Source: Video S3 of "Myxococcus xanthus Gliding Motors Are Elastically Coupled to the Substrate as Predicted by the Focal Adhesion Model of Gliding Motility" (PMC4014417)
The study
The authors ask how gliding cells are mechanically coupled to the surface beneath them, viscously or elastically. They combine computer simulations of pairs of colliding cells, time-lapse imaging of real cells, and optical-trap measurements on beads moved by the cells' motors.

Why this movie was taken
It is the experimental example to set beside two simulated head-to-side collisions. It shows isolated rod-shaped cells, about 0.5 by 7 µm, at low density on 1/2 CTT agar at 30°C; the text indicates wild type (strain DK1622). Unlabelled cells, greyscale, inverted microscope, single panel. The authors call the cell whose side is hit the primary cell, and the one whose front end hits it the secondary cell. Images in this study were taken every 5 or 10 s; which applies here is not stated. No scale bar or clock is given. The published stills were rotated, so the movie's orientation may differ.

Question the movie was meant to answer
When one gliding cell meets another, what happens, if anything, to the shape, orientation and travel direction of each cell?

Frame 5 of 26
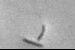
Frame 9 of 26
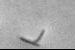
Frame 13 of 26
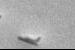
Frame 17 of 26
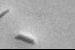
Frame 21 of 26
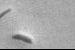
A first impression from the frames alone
The secondary cell slides along its neighbour about twice as fast as it approached, then drops to the neighbour's pace short of its tip. Seen by eye on the contact sheets: in frames 3-8 the secondary cell's front and rear each advance at a modest, fairly steady pace. Between about frames 12 and 16 its front runs along the primary cell at roughly double that pace, and its rear is also fastest then. The primary cell creeps slowly at the same time. By frames 17-18 the secondary cell has fallen abruptly to nearly the primary cell's speed, with rears level and its front just short of the primary cell's tip. The notes describe the sliding but not the overspeed or the sudden speed matching. Inference: part of the rear's speed could be the bent body straightening, but the front speeds up too. Pili anchored on the neighbour, low-friction slime beside it, or release of stored bending energy could drive the burst. Coupling that strengthens with contact length, or loss of the neighbour's flank or slime ahead, could end it. A spontaneous speed fluctuation is also possible.

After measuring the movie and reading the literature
A gliding bacterium speeds up along its neighbour
In the one filmed collision, a gliding Myxococcus cell moved about twice as fast while turning onto its neighbour's side as it had on approach, then slowed to about or just below the neighbour's pace; one event cannot show whether contact caused this.

What cannot be tested comes first. There is one real collision in the supplied files, so whether contact causes the speed change, and by what mechanism, is open.

Two Myxococcus cells meet head-to-side: one is struck on its flank, and the arriving cell bends and slides alongside it. The first reader thought the arriving cell ran along its neighbour about twice as fast as it had approached, then abruptly matched pace.

In this one event the speed-up is real. On approach the arriving cell moves about 1.2 px per frame. Its front then runs along the flank at 2.7 over frames 12-16, with position errors near 0.2 px. Its rear pole, measured away from the neighbour, accelerates in parallel from 1.4 to over 3. A synthetic cell driven at constant speed on the same route shows no false burst. Over frames 17-21 the front moves at 0.5, slightly below the neighbour's 0.7, and the fall takes about three frames. The struck cell slows too, from about 1.25 to 0.35 in frames 8-12.

Straightening of the bent body is probably not the main cause: both poles are already faster while the rear still follows its old course, and in the elastic simulation the tail's swing gives the rear only about 1.2 times its free speed and the front no gain. Timing errors fail because the struck cell is slow while the arriving cell accelerates.

The slowed neighbour has the sign expected if it were being pulled back, as by pili. But its slowing begins before the burst and it has recovered when the arriving cell is fastest; the two speeds do not trade off. Against any special mechanism, a third cell with no visible neighbour moves at 2.1 px per frame and stops within one frame. Against mere fluctuation, no contact-free four-step stretch exceeds 2.2, while the burst reaches 2.9. Matching to Fig. 2C implies 10 s per frame, putting the burst near 5-6 um/min, close to the stated mean of 4 (inferred).

In what I opened, the paper analyses orientation, not speed: Figs 2, 3, S2, S3 and S4. The nearest published results are that wild-type scouts outrun single-system mutants (PMC10495355) and that pilus-driven cells need a neighbour in reach (PMC2230681). What remains new is one both-pole speed trace through a collision. Aligning the existing 97 wild-type and 58 pilA tracks to first contact would decide it.

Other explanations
1. Body straightening or release of bending energy (about 15% as main cause). For: speed peaks while the bent rear swings in (frames 12-15), and the elastic model's rear also rises briefly then. Against: that model gain is only about 1.2x and its front shows none; the real front and trailing rear already run at about 2-2.5 in frames 10-12, while the rear still follows its old course. It may add to the peak.
2. Easier sliding on slime beside the primary, or release from a contact stall (about 10%). For: the rear slows to 0.5-0.9 for two steps at contact (frames 7-9). Against: later speed exceeds approach. Slime not visible; untested.
3. Uneven timing, stage drift or duplicated frames (under 3%). Against: in frames 9-12 the primary is slow while the secondary speeds up; the third cell is still in frames 19-26 while the pair moves; no repeated frames.
4. Blending of two dark cells shifting the apparent tip (under 3%). Against: the synthetic constant-speed cell gives no false burst, and the rear pole is measured away from the neighbour.
5. Adhesion to the neighbour ending the burst (untested). For: both fronts step forward together at frame 23, about 1.7-1.8 each. Against: the unaccompanied third cell stops more abruptly; the secondary is slower than the primary in frames 17-21, so they are not fully locked.

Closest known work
Nearest opened: PMC10495355 (passages): wild-type scouts of predating M. xanthus reach higher speeds than either single-motility mutant. Same: higher speed where both systems are present. Differs: population distributions, not aligned to collisions.
PMC2230681 (passages): A-S+ cells move only within a pilus length of another cell; collisions are modelled as stopping the cell. Same: neighbour-dependent pilus traction. Differs: no speed gain on contact.
PMC4731782 (passages): wild-type pole speeds at 10 s intervals in methylcellulose; cites aperiodic stick-slip S motility. Differs: isolated cells on polystyrene.
PMC3459850 (passages): single-cell speed fluctuations over 30% of the mean. Differs: rippling.
PMC4550276 (passages): simulated collisions align cells; agents keep about the same speed.
PMC3721248 (passages): contact-dependent membrane exchange; passages read give no contact speeds.
PMC4014417 (source, passages and figures): same event, alignment only.
Left as new: a both-pole speed trace through one head-to-side collision. Nine searches showed no such trace; paywalled work was not searchable.

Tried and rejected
A constrained two-rod fit through the aligned phase gave no output (apparently timed out). The simpler fit lets the rods overlap from frame 14, so its later positions were discarded and lane kymographs used. The first axis for the third cell hit its search bound; redone. A 'sum of the two speeds is conserved' reading was rejected: about 2.4 on approach, about 4.0 in frames 12-15. Lanes that lose the tip were dropped. Aligned rear-pole speeds after frame 14, and flank-lane front readings from frame 24 (tip lost from the lane), are not interpretable.

